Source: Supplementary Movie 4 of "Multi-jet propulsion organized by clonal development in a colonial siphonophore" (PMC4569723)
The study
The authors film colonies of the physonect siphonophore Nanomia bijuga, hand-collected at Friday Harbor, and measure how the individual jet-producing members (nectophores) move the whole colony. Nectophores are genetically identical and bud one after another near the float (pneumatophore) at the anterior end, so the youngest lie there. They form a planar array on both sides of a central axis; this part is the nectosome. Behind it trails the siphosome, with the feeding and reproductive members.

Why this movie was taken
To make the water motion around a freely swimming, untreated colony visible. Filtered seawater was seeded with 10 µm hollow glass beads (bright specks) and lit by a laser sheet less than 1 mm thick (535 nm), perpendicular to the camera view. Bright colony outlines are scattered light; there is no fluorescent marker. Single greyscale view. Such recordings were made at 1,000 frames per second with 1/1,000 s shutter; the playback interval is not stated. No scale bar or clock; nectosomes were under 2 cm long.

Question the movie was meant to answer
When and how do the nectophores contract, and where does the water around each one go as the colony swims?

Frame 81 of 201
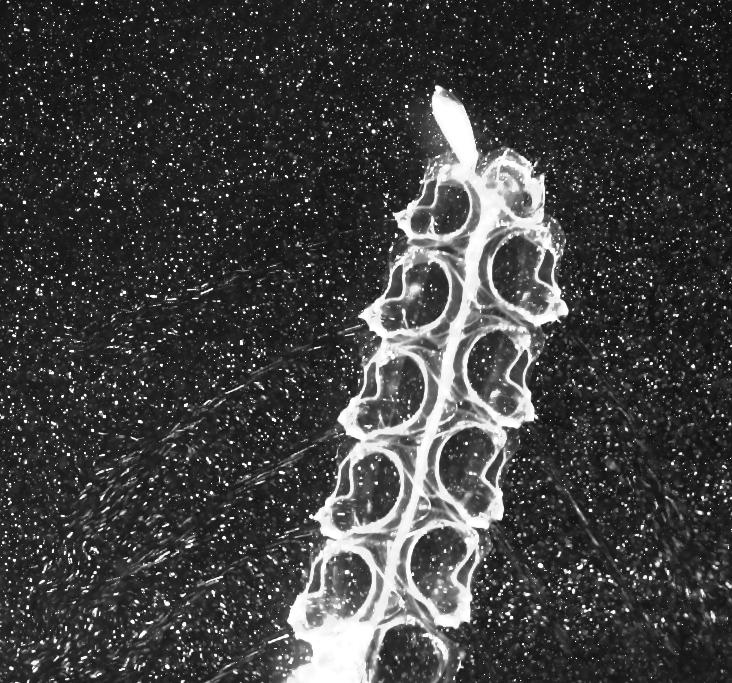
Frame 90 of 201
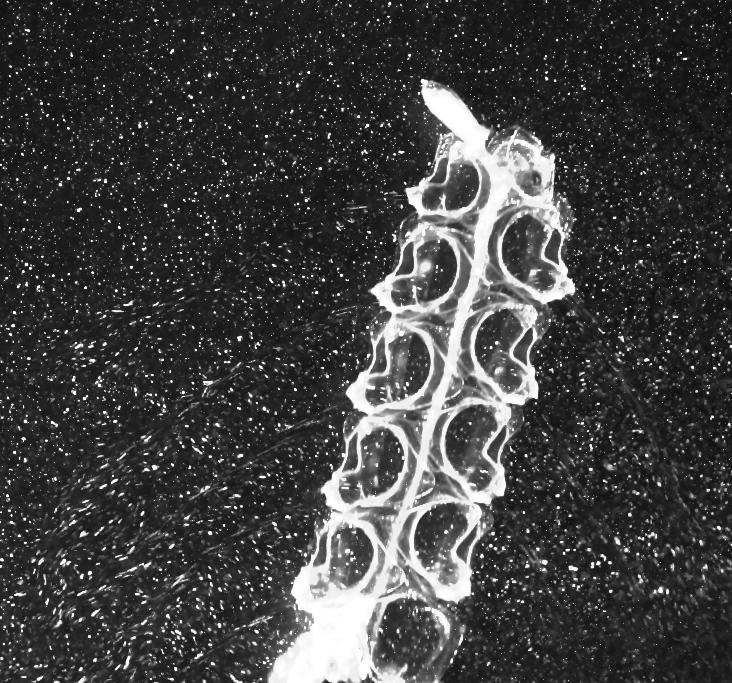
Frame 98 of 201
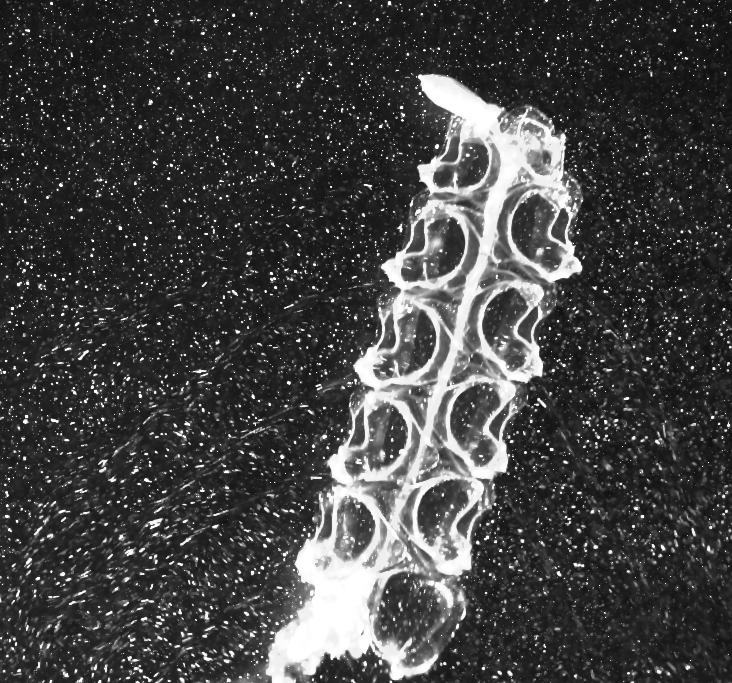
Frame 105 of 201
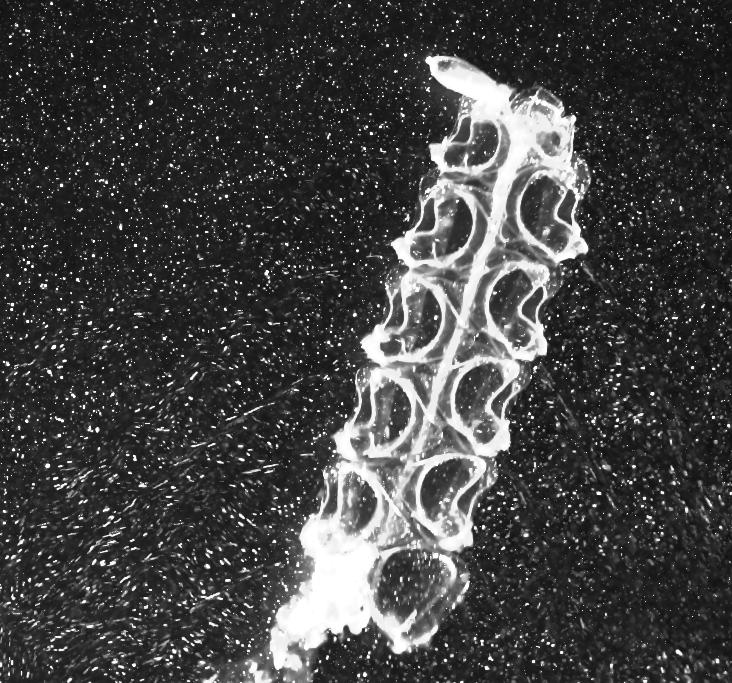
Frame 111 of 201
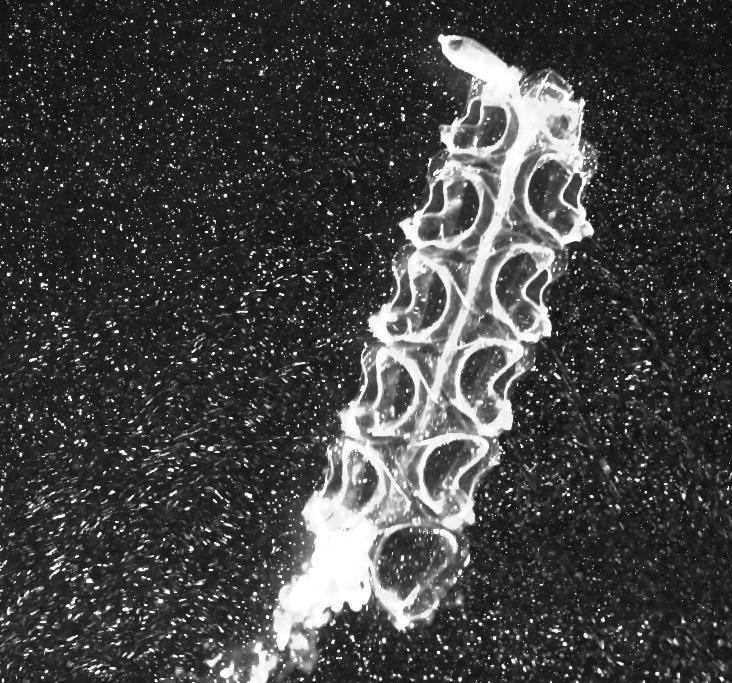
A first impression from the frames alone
Most of the turn comes late and continues through glide and refill, while the colony slips sideways rather than following its nose. Seen: only about one of roughly 24 degrees of rotation is present by frame 81. The front then keeps swinging away from the young jetting bell's side, at a steady rate even after ejection ends, while the rear keeps moving almost along its first line. Known: newly budded apical bells are credited with turning, and rotation without torque should be damped by water. Inference: the young bell's jet may only seed the yaw. An elongated body whose thrusting part is tethered to a draggy, curved tail could amplify a small yaw by sideways flow on the tilted nectosome or by off-axis pull from the siphosome. A brief small jet could then give a large turn at little cost. Unseen unequal jets remain a rival.

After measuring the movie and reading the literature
Siphonophore drifts through a turn, rear swinging outward
In one jet-powered burst a siphonophore's front section turned about 25 degrees while its middle kept to nearly the same straight line, so it skidded with its rear swinging outward rather than pivoting at its base; the turn came scarcely later than the swimming itself, and a second burst showed only a weaker, less certain version.

What could not be tested comes first: the movies give no forces, no out-of-plane flow and no colonies with the tail or a bell removed, so every statement about cause is inference.

A Nanomia colony fires its swimming bells almost together, accelerates and veers right. The first reader noted a late turn that outlasts the jets, and sideways slip. In this one event the description holds. Landmarks show 25° of rotation (21-29° by subset), about 14% by frame 81 and 45% after frame 141. The middle hardly changes course, 14.7° to 14.8° from frame 60 to 180, so heading and path separate by about 20°. Ejection lasts until about frame 140, so only the second half is glide and refill.

The lateness is mostly ordinary. Translation is just as late, and constant torque followed by free coasting fits the rotation (R² 0.998 stem, 0.969 all landmarks). But that model does not generalise. In Movie 1 it fits worse, rotation lags translation, and the yaw rate halves by the end; in Movie 5 yaw drops quickly after each pulse to a slower, persistent rate. Damping is therefore real, and Movie 4's nearly undiminished yaw suggests some further torque.

Of the reader's two amplifiers, tail pull is disfavoured: its line of action is on the opposing side from frame 151. Sideways flow remains possible, with an ideal-fluid moment as large as the jet torque. A late tenth bell has the right timing but no visible in-plane jet.

The useful residue is the pivot. In Movie 4 it lies near mid-nectosome early and near the nose later, and a 3° axis error does not bring it to the base. In Movie 1 it ends ahead of the middle, but its early position is undetermined. In Movie 5 it lies behind the middle. So a forward late pivot is seen in two of two bursts, a mid-body start in one of two.

The source paper assumes a pivot at the base for torque, in figures that appear to show this colony. The nearest other paper opened, PMC6784285, also defines it there. Figs 2 to 5 and Supplementary Figs 2 to 4 show no slip or pivot for bursts; Fig. 4c does plot rotation continuing between pulses. Skidding is ordinary for free bodies; the mismatch with the assumed pivot merits more colonies.

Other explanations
1. Sideslip (Munk-type) moment on the tilted nectosome, the reader's main idea. FOR: slip reaches 15-20° in Movie 4; an ideal-fluid estimate, 1-2 µN·m, matches jet torque in size; yaw does not slow in stem tracking. AGAINST: the inertial null fits Movie 4 without it; viscous crossflow ignored; Movie 1's yaw slows. Contributor 0.45, main cause 0.15.

2. Off-axis siphosome pull, the reader's second idea. FOR: tail tangent passes on the assisting side of mid-body at 101-131 (lever +215 falling to +15 px). AGAINST: about zero at 141 and opposing at 151-201 (-10 to -90 px) while turning continues. Tangent is only a proxy for tension. For the late turn 0.1.

3. Late, unpaired tenth bell as stern thruster. FOR: right side, behind centre, closes about 100-180. AGAINST: no in-plane jet seen by streaks or velocimetry; may be rolling out of the sheet. Contributor 0.2.

4. Unseen unequal jets until 201. FOR: out-of-plane flow unmeasured; right jets dim and leave the field. AGAINST: both flanks re-expand after about 140-165. 0.15.

5. Artefact (camera, bending, roll). AGAINST: far beads nearly still early in the burst; subsets agree in sign. FOR: stem bends early, S3-S4 by 9° against under 1° for S1-S2 by frame 81; front leaves the field. 0.05 for the whole effect, but several degrees of error.

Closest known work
Nearest, opened: PMC6784285 (opening and keyword passages only). Nanomia bijuga turning by one apical bell, mean 104 and maximum 215 deg/s (highest 363), R/L 0.15, rotation centre defined at the nectosome base. Same: species and turning rate (here about 150-230 deg/s if frames are 1 ms). Differs: single-bell turns with little forward motion; no slip, moving pivot or coasting in what I read. Left as new: a path-heading split of about 20° and a pivot ahead of the base in one synchronous burst, with partial support from a second.

PMC4569723 (source, opened): single-bell turn, heading persisting between pulses, base pivot assumed.

PMC13327542 (opened by keyword): Nanomia septata nerves; nothing relevant returned.

PMC7211845 (search abstract only): boxfish body unstable in yaw; a relative of rival 1.

PMC11095445 (search abstract only): salp chains spun by oblique jets; different motion.

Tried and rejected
Siphosome pull as driver of the late turn: tangent on the opposing side from 151.

Tenth bell as a shown thruster: timing fits, no in-plane jet found, by velocimetry that finds other bells' jets.

Clear left-before-right onset: order mixed (bells 3, 5, 7, 9 at frames 35, 34, 41, 44; bells 2, 4, 6, 8 at 40, 32, 41, 65; bell 1 not tracked).

Free coasting as a general rule: dropped after Movie 1 (R² 0.90-0.97, yaw rate halves) and Movie 5 (fast drop after each pulse).

My earlier statement that Movie 1's pivot 'does the same': narrowed; its early pivot is not determined.

Left-right jet momentum: not attempted, right jets dim and leaving the field.

Rate bump near frame 51: a landmark enters there; ignored.

Movie 5 axis: landmark pairs disagreed, set to 22° at index 170; ±5° keeps the pivot behind the s=0 reference. Its base (-350) is extrapolated from the last frame, and during pulses the best pivot is -169 to -271, not at the base.

